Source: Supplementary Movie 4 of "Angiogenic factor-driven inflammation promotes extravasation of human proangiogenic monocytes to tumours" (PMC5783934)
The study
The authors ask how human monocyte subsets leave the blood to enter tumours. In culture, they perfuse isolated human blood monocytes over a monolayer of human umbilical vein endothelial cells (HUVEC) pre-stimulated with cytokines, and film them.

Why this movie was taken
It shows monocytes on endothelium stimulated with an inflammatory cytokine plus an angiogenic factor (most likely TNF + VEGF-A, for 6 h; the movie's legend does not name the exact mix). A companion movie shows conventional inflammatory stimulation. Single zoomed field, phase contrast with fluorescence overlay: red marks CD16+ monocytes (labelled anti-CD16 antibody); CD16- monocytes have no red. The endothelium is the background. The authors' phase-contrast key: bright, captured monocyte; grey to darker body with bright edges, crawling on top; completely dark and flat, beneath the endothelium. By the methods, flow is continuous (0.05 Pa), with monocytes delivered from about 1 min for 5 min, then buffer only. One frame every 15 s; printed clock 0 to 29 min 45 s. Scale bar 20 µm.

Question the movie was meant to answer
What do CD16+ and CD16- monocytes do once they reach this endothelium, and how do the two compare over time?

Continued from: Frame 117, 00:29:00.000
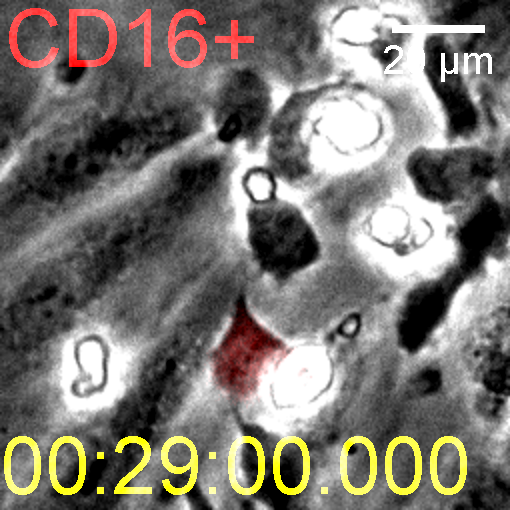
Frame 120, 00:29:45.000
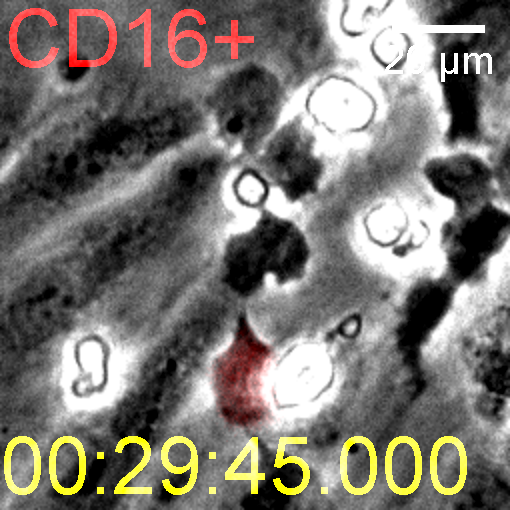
The endothelium finishes admitting the spindle-shaped monocyte: its remnant shrinks to a spot of about 3 µm while the dark sheet beside it broadens to about 18 µm, still without CD16. It is probably a CD16- cell, essentially across within about 75 s. Next to it, the dark CD16- body spreads into two lobes and shifts about 4 µm away from the small bulb, which stays near 7 µm and is joined to it only by a narrow neck. The lower CD16+ cell parted from a bulb of this size at the same spot around 18:00, so the bulb is more likely an independent small cell than this monocyte's last uncrossed part.

The lower CD16+ monocyte advances another 4 to 5 µm past the rounded endothelial body, keeping its tapered rear, so directed migration underneath continues. The curved dark cell withdraws its thin arm and compacts as the round cell moves off, confirming they are separate. A dark CD16- cell extends a slender process. Several bright monocytes remain on top, including the bilobed CD16- cell that has not moved or flattened since about 8:00, so arrest need not lead to crossing.

In this field, both tracked CD16+ monocytes probably crossed, as did several CD16- cells; the numbers cannot establish a subset difference.

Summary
Stimulated endothelium captures monocytes from flow, and many then reshape and pass beneath it. The monolayer starts without identifiable monocytes. Capture is sparse and often fails until about 6:15, when a burst of cells arrests, probably through integrins. Early darkening often reverses. The first captured cell, at the field edge, darkens at 2:30, rounds up by 5:45, then shrinks in place and probably crosses around 7:00. Another darkens at 7:30, is round again by 11:00, then flattens by about 12:45 and stays dark, so it has probably crossed.

CD16+ monocytes are first visible at 9:45, in a cluster. The lower one sends out a CD16-bearing fan at 12:30 and is probably through by about 17:00. The upper one crawls and probes, then flattens between 18:00 and 18:45. Both stay dark. The upper migrates away at roughly 9 µm/min, while the lower pauses, repolarises and is still moving at 29:45. Further CD16- cells probably cross up to the end, while other monocytes remain bright on top; one bilobed CD16- cell has not moved since about 8:00. Shape changes suggest lamellae pushing underneath. The authors' movie with labelled VE-cadherin supports a junctional route, but no junction is visible here.

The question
Both tracked CD16+ monocytes are captured, probably cross and migrate beneath the endothelium; several CD16- monocytes probably do the same. At 15:45 one CD16+ cell is bright on top and the other is partly through; at 23:00 both are dark and flat, and at 29:45 one remains in view. Dark unlabelled cells in these frames show the CD16- counterpart.

The movie answers what each subset can do, but two CD16+ cells and reversible darkening prevent reliable rates or fractions, and it shows no clear subset difference. The companion movie of conventional inflammation looks different: two CD16+ cells keep bright edges or round up again from about 4:00 to 29:30, while several CD16- cells are dark and flat from about 10:00. The contrast fits the added angiogenic factor enabling CD16+ crossing, but one field per condition cannot prove it.

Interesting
1. Three unlabelled monocytes darken, then brighten (7:30–11:00, 10:45–12:45, 13:30–14:15). They are compact and almost black, whereas the first lasting sheets are larger, paler and form around a shrinking bright bulb. The reversing cells may therefore only flatten on top, although classical monocytes can return from beneath endothelium in culture (PMC5357784). The reversal is clear, its depth unknown. Live confocal imaging with labelled VE-cadherin would distinguish them.

2. Crossing time varies within CD16+ cells: about four and a half minutes from first fan for one, roughly 45 s for the other. Local junction opening, prior probing or nuclear passage could set it; nothing here reports which. The 7 µm bulb beside a dark CD16- cell at 29:45 should not be read as a stalled nucleus, because a bulb of that size sat at the same spot from about 13:00, apart from 23:45 to 26:15 when its outline merged with or swelled beside a rounding neighbour. A nuclear dye would settle both points.

3. Both CD16+ cells and at least two unlabelled cells enter within one small region, suggesting a permissive site or cell-to-cell help. Endothelial transmigration hotspots set by uneven ICAM-1 are known for other leukocytes (PMC9827561). Confidence is low, because capture there was also clustered. Mapping many entries against VE-cadherin gaps and ICAM-1, compared with positions randomised among arrested cells, would test this; sparse delivery would separate the two explanations.

